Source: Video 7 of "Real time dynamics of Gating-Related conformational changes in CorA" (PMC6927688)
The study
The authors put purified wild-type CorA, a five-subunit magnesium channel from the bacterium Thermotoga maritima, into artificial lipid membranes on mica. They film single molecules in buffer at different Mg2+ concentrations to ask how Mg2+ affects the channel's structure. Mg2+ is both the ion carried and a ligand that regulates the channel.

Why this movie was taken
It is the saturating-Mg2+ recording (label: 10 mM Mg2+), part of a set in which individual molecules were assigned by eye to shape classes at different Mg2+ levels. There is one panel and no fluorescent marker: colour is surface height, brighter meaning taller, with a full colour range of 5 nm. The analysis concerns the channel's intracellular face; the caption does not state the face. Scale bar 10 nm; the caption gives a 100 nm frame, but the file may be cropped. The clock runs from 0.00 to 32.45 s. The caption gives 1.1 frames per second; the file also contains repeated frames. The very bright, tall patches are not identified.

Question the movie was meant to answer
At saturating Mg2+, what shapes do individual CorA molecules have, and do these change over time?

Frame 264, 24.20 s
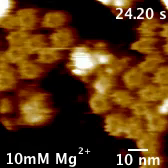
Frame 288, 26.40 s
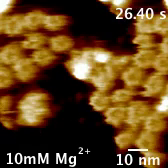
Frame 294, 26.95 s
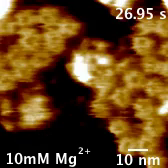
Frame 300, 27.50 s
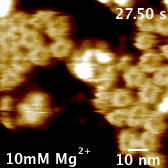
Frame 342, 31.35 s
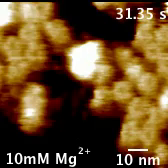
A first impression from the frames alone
A slender, slanted object with no ring form persists among the pentameric rings at saturating Mg2+. Seen: in the close-ups from 25.85 to 30.25 s one site holds a narrow bar, by eye about 8 nm long and 3 nm wide, with no central dip. It is slanted at 25.85, 26.95, 29.15 and 30.25 s, flatter at 26.40 s and slightly forked at 27.50 and 28.60 s. The ring beside it shows a clear rim and dip in the same scans, so a blunt tip does not explain the missing ring. The bar is oblique to the scan lines and recurs in the same place, so it is not a simple streak or one sheared passage. A low oblong seen there from 22.55 s may be the same object. At 31.35 and 32.45 s, when the tip seems blunter, the site reads as a low rounded unit. Inference: it could be a pentamer that is tilted, partly dissociated or collapsed, the exposed edge of a ring partly covered by the tall material, or a contaminant. The earlier notes assigned every channel-height unit to round rings and missed it. If it is CorA, it is a lasting non-ring form at 10 mM Mg2+.

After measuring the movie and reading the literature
One lasting bar-shaped object among ring-shaped channels
In a layer of ring-shaped magnesium channels at saturating magnesium, one spot beside a tall lump shows a narrow bar instead of a ring in ten successive scans, but it is thinner than simple models of a tilted or broken channel predict, so it may not be a channel at all.

Two things limit this report. The identity of the object could not be tested, because raw heights, retrace images and faster scans are not available. The one model test I could run went against the simplest channel reading.

At saturating Mg2+ CorA should look like a flower: five cytoplasmic domains around a dip. Most resolved units in Video 7 do. One site, between the small tall lobe and the upper-right patch, does not.

What is seen is one object in 10 of 10 distinct scans, 25.85 to 30.80 s; file frames repeat about six times. It is an oblique bar, 3.0-3.8 nm wide in every scan. Its axis swings between about 20 and 70 degrees. Averaged after alignment on the neighbouring ring, it measures 8.1 x 3.7 nm, has no central dip, reaches the grey level of the ring rim and covers 36% of the ring's area. The neighbouring ring shows its dip in the same scans. Of 40 random sites in the layer, none matched the bar in contrast, recurrence and axis consistency together, although a few matched one of these. A free line search was less selective.

Persistence is shown for about five seconds only. Imaging sharpens at 22.55 s, and at 31.35 s the field rearranges and blurs; beyond those limits the object cannot be followed.

What it is remains open. Length, height and area suggested two neighbouring CorA domains. In a simple simulation two domains are wider (5.0 nm) and larger (47% of a ring), and rigidly tilted pentamers are stubbier, with a length-to-width ratio of at most 1.5 against 2.2. The model is crude, so a tilted, squeezed or incomplete channel is weakened, not excluded. A strand of the tall material beside it is at least as likely: the bar runs into that material in two scans. The dark upper flank argues against a ring hidden under the lobe or an edge shared by two rings.

Other movies do not settle it. None of four shows the same bar, but the 10 mM parts of Videos 4 and 5 are too crowded or blurred. Video 8, without Mg2+, has a wider wedge.

The paper pools asymmetric molecules of all kinds as open-+, about 7% at 10 mM. It neither describes this bar nor says whether it was counted. Later work proposes asymmetric states with Mg2+ bound. So the shape is real, but it is one unreported object of unknown identity, and it says nothing yet about gating.

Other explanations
(1) One CorA with only about two domains at ring height (tilted, squeezed, damaged or partial), about 35%. For: length equals the two-domain model (8.1 nm), area is between the one-domain (27%) and two-domain (47%) models, height equals the rim. A 45-degree tilt matches the area (38-49%). Against: width and ratio fit neither; no scan shows the tracked object as a ring; the side facing the gap falls to 28 grey, so other domains would be absent or far lower. The model is spheres with a parabolic tip and an assumed 5 nm relief, not atomic structures, and the area threshold is matched to the ring, so it weakens rather than excludes this. (2) A ring of which one wall is registered, through motion or force: width like a ring wall and a swinging axis; against, it recurs 10 of 10 beside a clear ring. About 15%. (3) Edge of a ring hidden under the tall lobe: the upper flank is dark, not tall; about 6%. (4) Shared edge of two rings, streak or tip artefact: no second ring on the dark side, oblique to scan lines, 0 of 40 null sites match; about 4%. Percentages are judgement.

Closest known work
Nearest, opened: PMC6927688 (source): non-ring CorA pooled as open-+, including at 10 mM. Left as new: only one slender object followed for ten scans, of unproven identity. PMC8865849 (opened, passages): SANS, NMR and simulations propose symmetric and asymmetric states with or without bound Mg2+; ensemble data, no bar, no single-molecule persistence. Seen only as search abstracts: PMC4579555 (asymmetric M. jannaschii CorA, low Mg2+), PMC4208002 and PMC4043118 (aberrant or incomplete rings of other proteins).

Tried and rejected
Not possible here: raw height in nm (palette uncalibrated and clipped), trace against retrace, a faster scan, atomic AFM simulation. Came out against a CorA reading: the sphere-model simulation of 1-4 domains and of rigid tilts reproduces neither the width nor the elongation together with the area. A first wide ring search mis-locked in 25.30, 26.40, 27.50 and 28.60 s and was redone. Per-scan threshold segmentation merged the bar with neighbours and was dropped. The free line search is not specific. Following the object before 22.55 s or after 30.80 s failed.

